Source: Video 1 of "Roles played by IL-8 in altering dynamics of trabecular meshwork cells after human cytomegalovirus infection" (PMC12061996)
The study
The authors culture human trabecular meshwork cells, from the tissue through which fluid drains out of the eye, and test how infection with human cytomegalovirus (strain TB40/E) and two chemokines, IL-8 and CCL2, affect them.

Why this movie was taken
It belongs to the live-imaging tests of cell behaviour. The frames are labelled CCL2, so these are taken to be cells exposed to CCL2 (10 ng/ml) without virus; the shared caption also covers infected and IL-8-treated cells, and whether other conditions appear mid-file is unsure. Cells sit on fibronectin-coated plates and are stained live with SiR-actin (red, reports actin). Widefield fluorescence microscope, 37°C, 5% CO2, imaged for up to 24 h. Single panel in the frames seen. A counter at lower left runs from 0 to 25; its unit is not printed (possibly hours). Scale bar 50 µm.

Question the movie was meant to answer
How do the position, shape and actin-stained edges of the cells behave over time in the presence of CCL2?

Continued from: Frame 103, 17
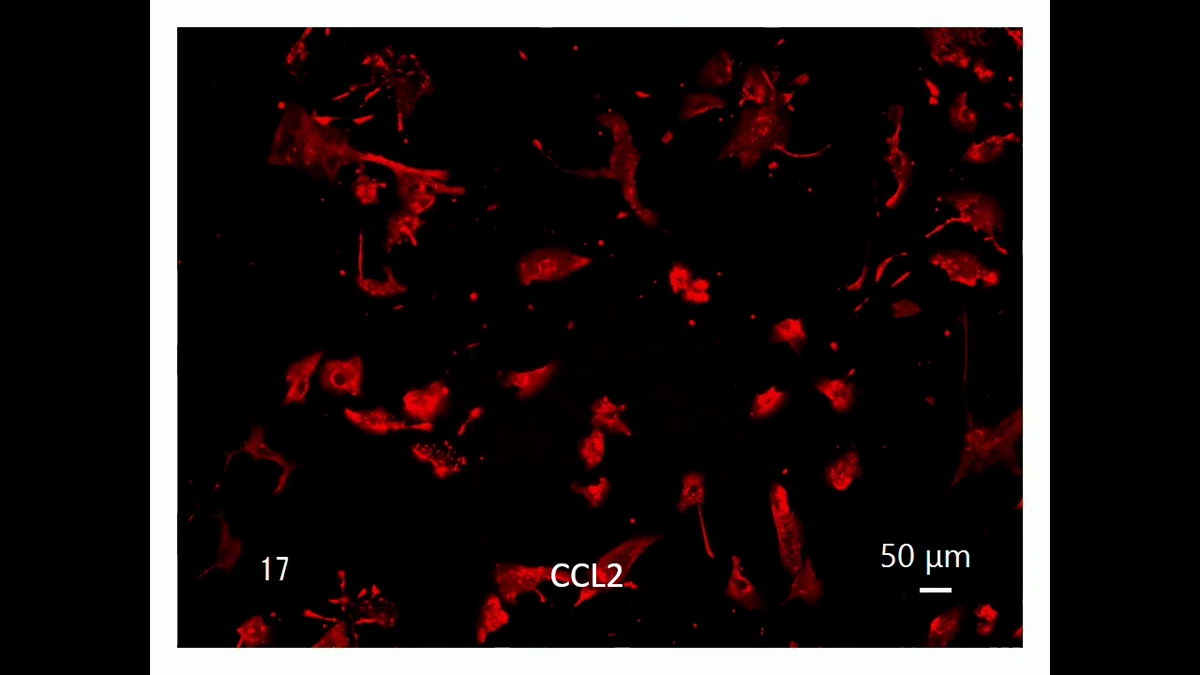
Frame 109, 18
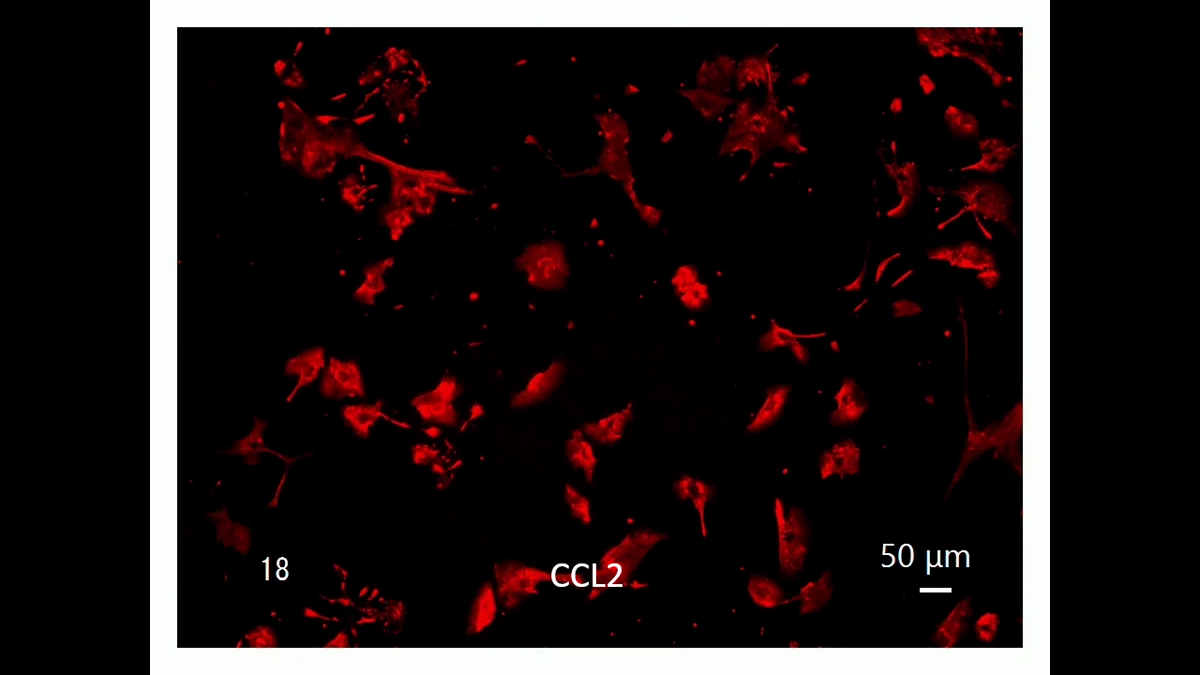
The cells are recycling their adhesions: old tails let go while other cells build new processes. The tailed cell beside the three-cell row shows this best. Its body barely moves while its tail tip retracts about 35 µm, so the rear adhesion probably failed under myosin tension. The L-shaped cell below the large upper-left cell loses its long upright process too. Meanwhile the right-centre daughters re-elongate, one into a spindle and one into a branched form with a straight arm, so polarity is repeatedly lost and rebuilt.

Crawling also reverses: the lowest cell of the three-cell row moves about 30 µm down and leftward, again against a fixed CCL2-guided heading. Near the bottom right, one cell rounds smoothly and shifts about 35 µm, now joined to a neighbour by a thin process.

The dividing cell's lobes have closed up again and their cleft is less distinct, so separation is not the steady progress I implied. They may be daughters still adhering, or incomplete cytokinesis.

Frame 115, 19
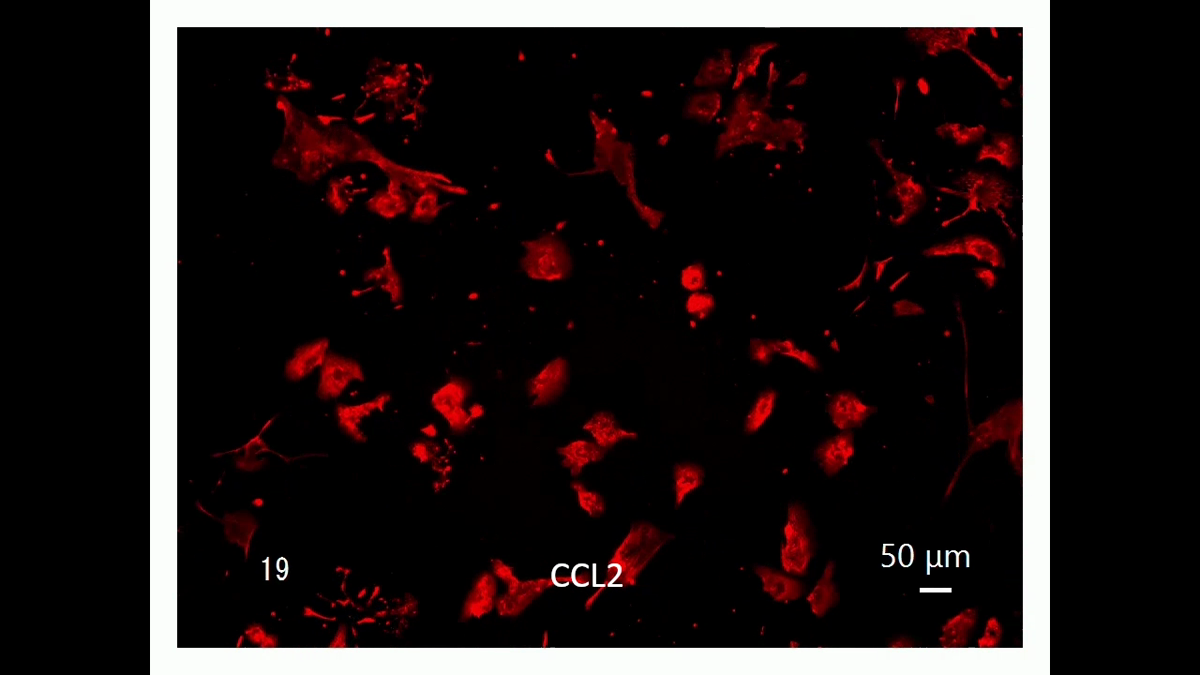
The dividing cell has most likely completed cleavage: its ruffled, reclosed lobes are now two smooth, rounded bodies with a narrow gap. They still sit side by side and have not respread, so a thin bridge cannot be excluded, but the earlier closing-up was probably daughters touching rather than failed cytokinesis.

The tailed cell beside the three-cell row finishes its release. The tail tip retracts by roughly 50 µm into a compact teardrop, while the body moves only about 15 µm, so rear detachment yields little travel here. The right-centre daughters also lose their straight arm and spindle length, again showing short-lived polarity.

Near the bottom right, the rounded cell flattens into an angular shape about 30 µm closer to its neighbour as their visible link disappears, probably through renewed integrin adhesion. The ragged upper-right group now resolves into distinct bodies, strengthening the overlapping-cells reading. No shared heading appears.

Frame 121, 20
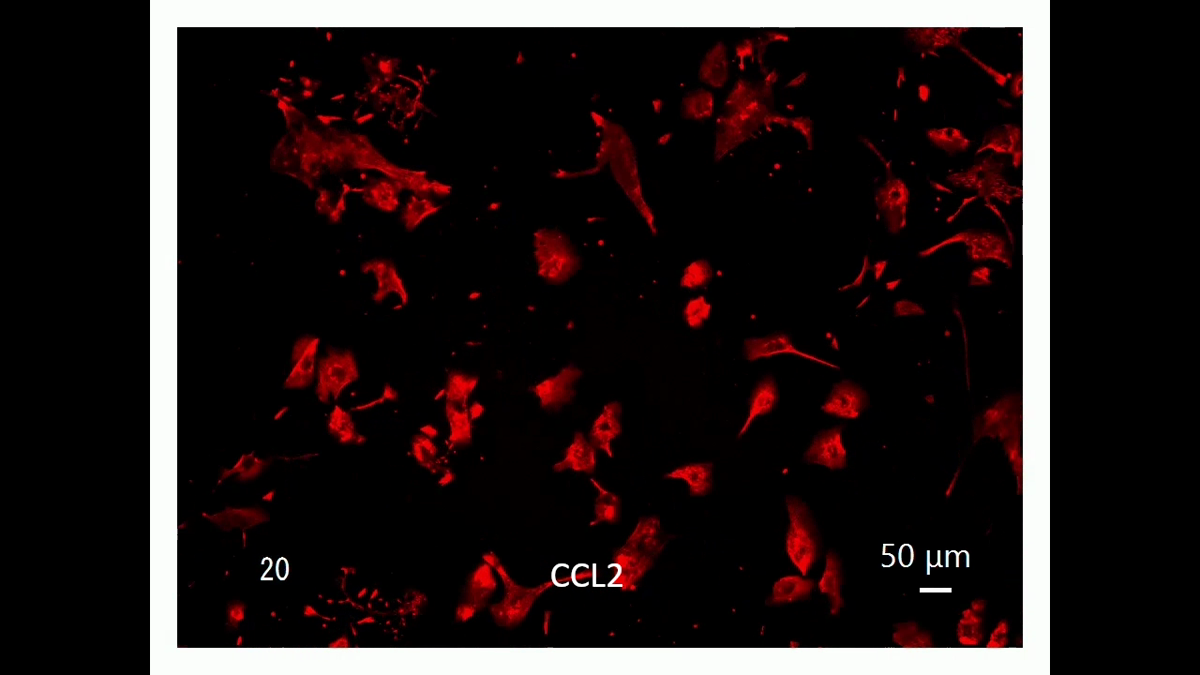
The daughters have now plainly separated: their centres move from about 40 to 60 µm apart across a dark gap, and the lower one swaps its smooth outline for an angular, ruffled one. That settles cleavage as far as actin can show, and integrins and actin polymerisation are probably restarting spreading.

Elsewhere, the cells rebuild polarity. The lower right-centre daughter gains a tapered tail, and the upper one extends a thin, straight process toward the right-hand pair. The released teardrop cell turns its point from downward to leftward while its body hardly moves, so the axis can reset without travel. The lowest cell of the three-cell row reverses again, moving roughly 30 µm right with a process toward its former position.

At the right edge, a large cell's long upright process is left as an isolated strand, further support for tail shedding. The bottom-centre cell instead loses its lower tail, leaving no clear remnant. No shared heading emerges.

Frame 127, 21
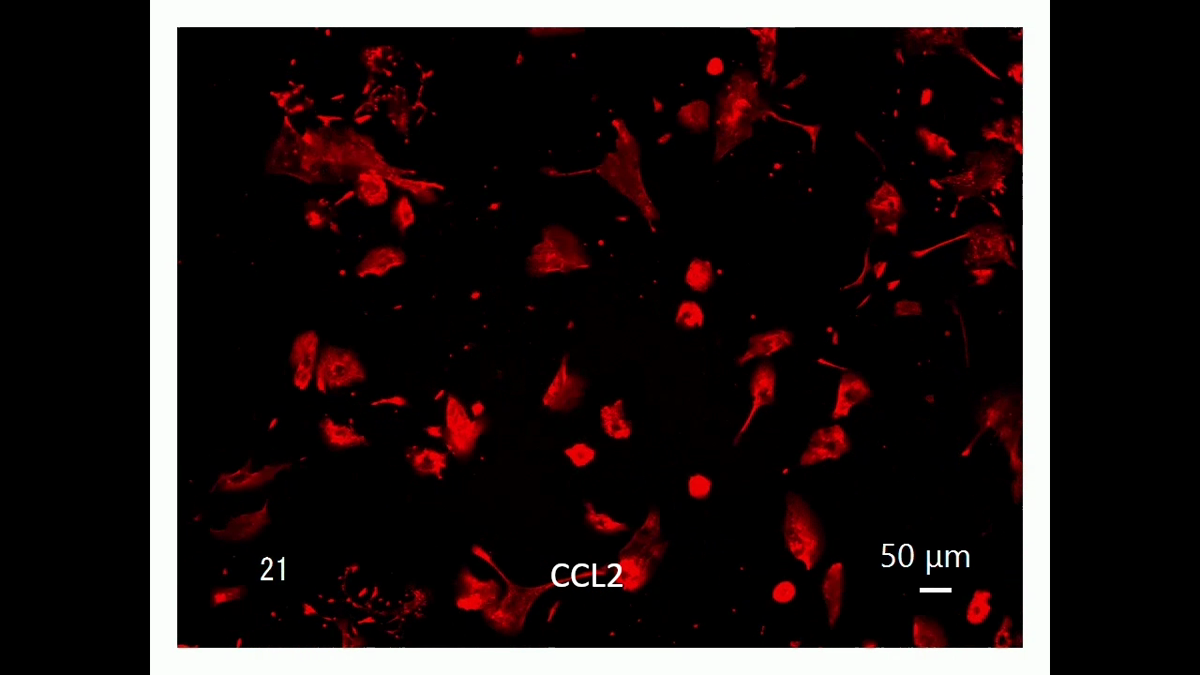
Several cells are probably entering mitosis again. Three separate cells pull in their corners and become smooth, actin-bright spheres: the released teardrop beside the three-cell row, a flat cell near the bottom right, and one at the top next to the large branched cell. Before division, cells typically release adhesions and build a RhoA-driven actomyosin cortex, which would give this shape. No cleft is visible yet, and earlier rounding sometimes reversed, so contraction or weak attachment remains possible. If the teardrop divides, its tail release and axis turn, which I read as polarity resetting, were more likely preparation for division.

The recent daughters barely separate further, and the lower one loses its ruffles for a smoother outline, so its respreading has stalled. In the three-cell row, the middle member compacts, the lowest loses its long process, and gaps widen. The upper right-centre daughter retracts its straight process, leaving a strand near its former tip. The L-shaped cell below the large upper-left cell straightens and shifts about 30 µm upward. No shared heading appears.

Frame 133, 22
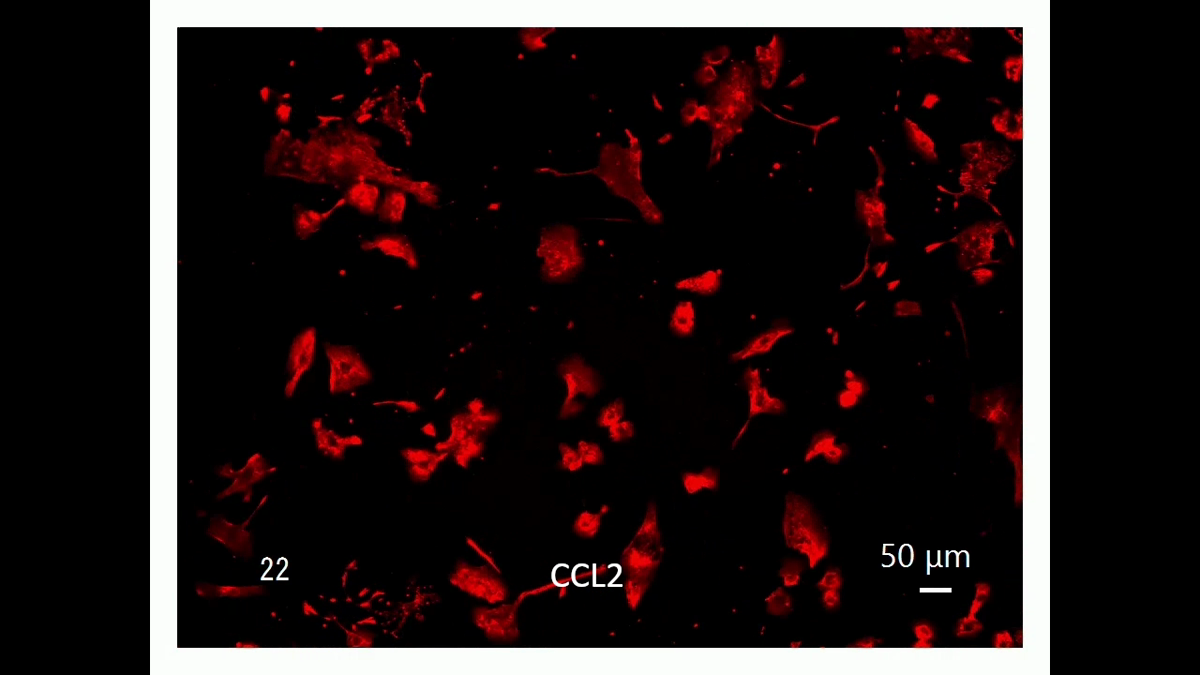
At least four cells have probably divided, each now replaced by two small bodies: the spheres near the bottom right and at the top, and a neighbour of each. The neighbour of the bottom-right sphere was an elongated cell one clock ago, so rounding and cleavage can both fall between frames. The top sphere and its neighbour are the pair that formed beside the ragged cell at clocks 9 and 10, so these sisters are dividing together. The teardrop beside the three-cell row becomes one short body with two broad ends; it may be pinching, but respreading undivided remains possible.

Two members of the three-cell row and the upper cell of the right-hand pair now look two-lobed. No smooth sphere was caught in all of them first, but the compact, paired lobes fit division better than blebbing.

The upper recent daughter finally polarises into a tapered wedge, while its sister stays oval and their spacing hardly changes, so respreading need not drive dispersal. The branched cell at the bottom loses its upright arm as an isolated actin rod, again consistent with adhesion-held shedding. At upper right, the cell beside the beaded strand stretches in two opposite directions and again reaches that strand. No shared heading appears.

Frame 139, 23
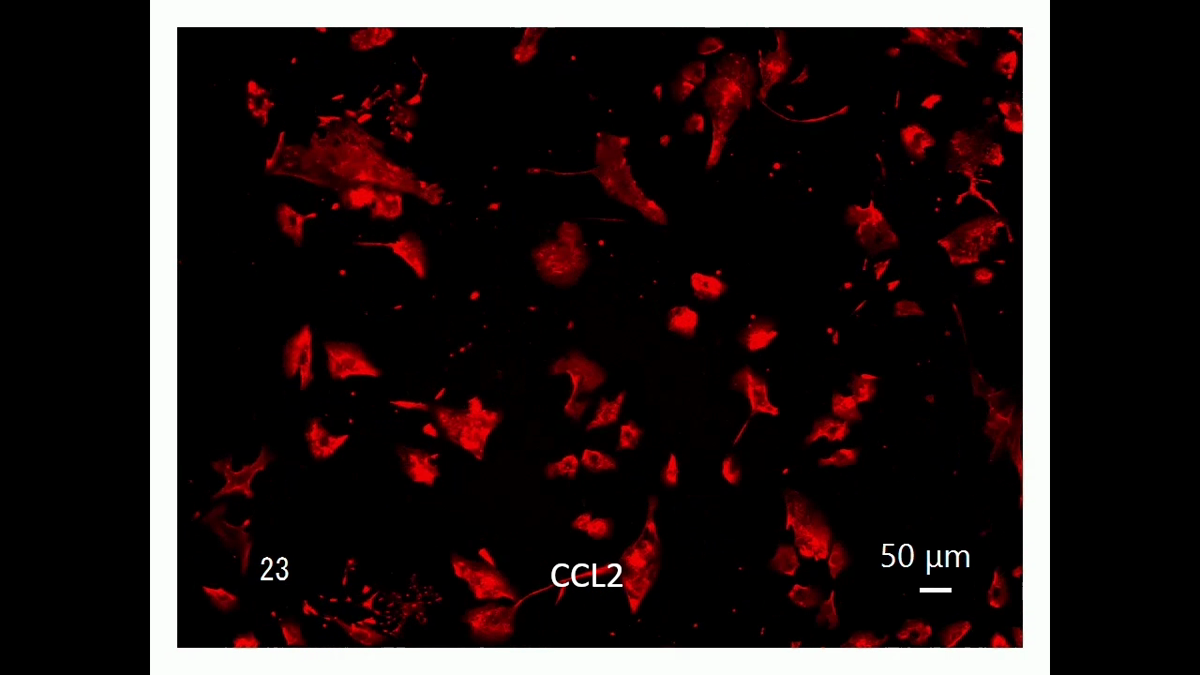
The cells are in a wave of division and daughter dispersal. The teardrop's body is replaced by two small cells about 95 µm apart, so it most likely divided, strengthening the idea that its tail release and rounding prepared it for mitosis. Both two-lobed members of the three-cell row likewise resolve into pairs of separate, pointed cells; the lowest member is now two-lobed itself.

Each cell of the right-hand pair now appears as a pair too. These two were born from one sphere at clocks 10 to 11, and the row's upper two members were also born together then, so sisters divide again in step about 12 counts later. If the counter is in hours, that is a short cycle for human cells.

The small bottom-right cells spread and separate, probably as integrins re-engage. The upper right-centre daughter compacts brightly, perhaps before mitosis, while the beaded-strand cell loses both arms. The large right-edge cell reaches back to the strand it had left, so a separated process can be rejoined. Pairs separate along different axes, giving no shared heading. Medium-alone cells also round and split again late in their movie, so this wave does not require CCL2.

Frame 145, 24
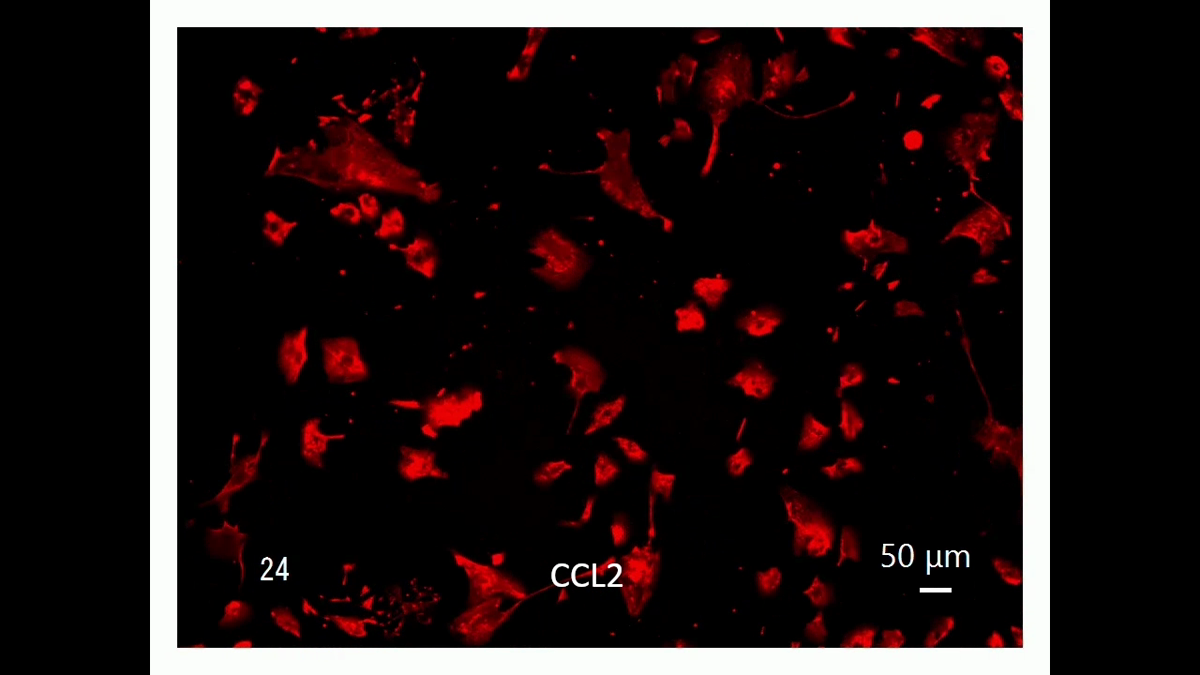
The cells carry the division wave forward into dispersal. The three-cell row's last member, two-lobed before, is now two separate cells about 55 µm apart, one trailing a thin tail, so cytokinesis there most likely finished. The teardrop's daughters part further, from about 95 to 120 µm, and the small bottom-right cells also spread outward, each group in its own directions. This fits migration or contact repulsion better than a common CCL2-guided heading.

A new cell at upper right pulls in its corners to a smooth, actin-bright sphere, probably entering mitosis. Three bodies now stand below the large upper-left cell where two were distinct, suggesting another division. The right-centre cell that compacted brightly instead flattens as one, so I overweighted mitosis there.

Just below it, a tailed cell contracts and leaves its tail as an isolated actin rod, the clearest support yet for myosin pulling against a persistent adhesion.

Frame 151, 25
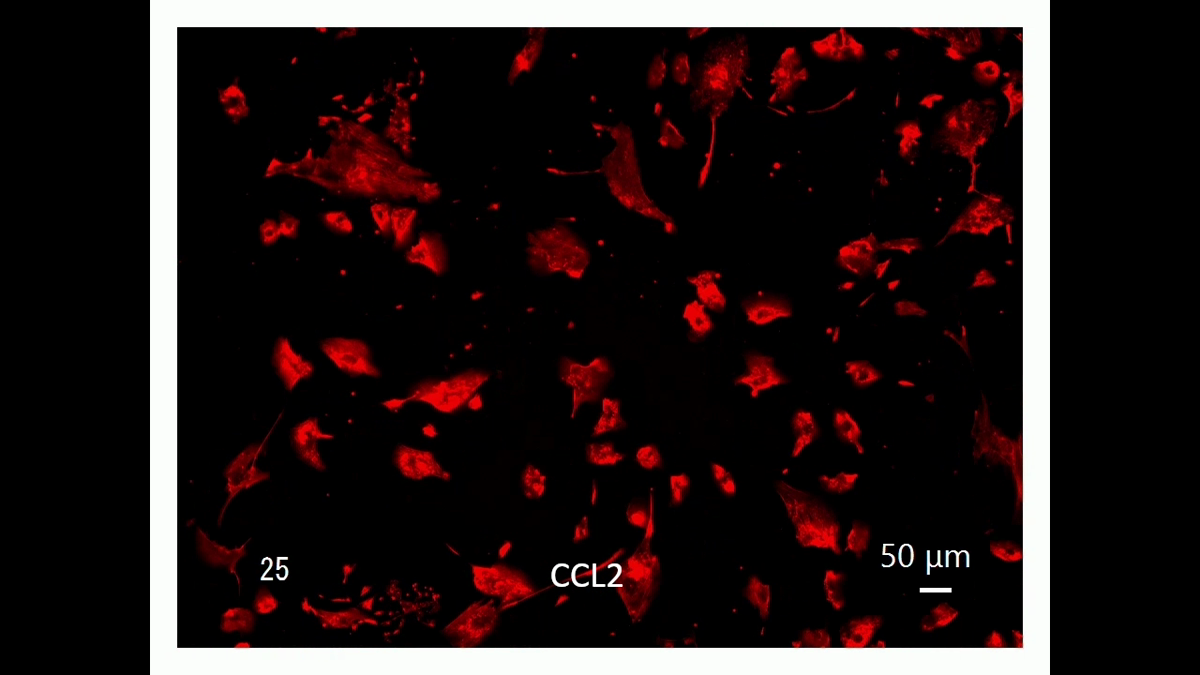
The cells end the movie still cycling between contraction and adhesive spreading. The bright, knobbly cell in the left-centre flattens into a spindle, so its compaction was reversible. The upper-right sphere becomes ragged without a clear split; early respreading or unfinished division both fit. The small angular cell below the large upper-left cell is replaced by two touching bodies, probably daughters.

Long processes keep failing under tension. The curved arm of the large branched cell at the top is cut off as a separate strand, and the right-edge cell's upright strand breaks, leaving a stub near its former tip. The tailed cell beside the three-cell row's descendants shortens its tail instead. The rod I called the clearest shed tail is gone and its likely parent lies about 35 µm away, so such remnants may not persist.

The recent daughters draw back together, from about 55 to 45 µm. CCL2-exposed cells thus reshape, divide and crawl without a shared heading, and so do cells in medium alone, which also end with several smooth spheres. Any CCL2 effect must therefore be a difference of degree, which one field cannot show.

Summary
Trabecular meshwork cells hold their shape by balancing integrin grip on fibronectin against actomyosin pull, and this movie shows that balance being repeatedly broken and rebuilt. At clock 0 the cells are sparse, many of them spindle-shaped or multi-armed. By clocks 3–8 they are retracting arms, compacting and re-extending, mostly within about a cell length of their start, and some leave actin-positive remnants where their tails were.

From clocks 9–11 at least seven cells compact and become pairs, including the former three-armed cell. This fits cortical contraction followed by cytokinesis, and a few more follow at clocks 13–16. Daughters then respread and disperse (clocks 12–15), while crawling cells turn or reverse and neighbours meet and part (clocks 15–20). Smooth, actin-bright spheres appear at clock 21, and new pairs follow at clocks 22–24. By clock 25 there are roughly twice as many cell bodies as at the start, most of them small, although fragments, overlap and cells crossing the field edge make this count approximate.

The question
In CCL2, the cells remain attached and dynamic. They crawl about 15 µm per count without a shared heading, switch repeatedly between stretched and compact shapes, and reorganise actin at their margins between smooth, knobbly and pointed forms. Clocks 0, 3 and 8 show the reshaping, clocks 11–13 division and dispersal, and clocks 15–20 the turns and reversals. Clocks 21–25 show renewed rounding and pairing.

The companion movie in medium alone shows the same kinds of behaviour: arm loss, knobbly compaction, rounding, division, a similar step size and a rough doubling of cell bodies. CCL2 is therefore not needed for any of them. In other work, a tenfold higher CCL2 dose raised stress fibres, myosin-linked contraction and wound closure in these cells (PMC8298573), so a quantitative effect remains possible. One field per condition cannot show it, and frames this far apart miss fast protrusions. The actin signal also brightens steadily with and without CCL2, probably from dye loading, so brightness alone is not evidence of more actin.

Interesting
Divisions cluster around clocks 9–11 and 21–24, and three sister pairs born in the first cluster each divide again in the second, about 12 counts later. Sisters inheriting the same cell-cycle phase could explain much of the second cluster, though the former three-armed cell's daughters do not divide again. I am fairly sure of the lineages but not of the counter's unit; 12 hours would be short for primary human cells. A DNA or cell-cycle marker, with and without CCL2, would test this.

Two branched cells, one above the large upper-left cell and one near the bottom left, seem to break progressively into scattered actin-positive fragments, clearly from about clock 13 and with early signs at bottom left. Similar fragmented cells appear in the IL-8 and virus movies, and a beaded cell persists in medium, so CCL2 is unlikely to be the specific cause. Apoptosis, light or dye toxicity, or extreme arm shedding all fit. A live caspase reporter, a membrane dye and lower light or dye doses would help.

Large, dim, spread cells at upper left and upper centre persist to clock 25 without visible division, while many smaller cells divide; medium alone keeps such cells too. They may be senescent, polyploid or a different cell type. I am only moderately sure they are the same cells throughout. Lineage tracking, DNA content, p21 and trabecular meshwork markers would separate these.

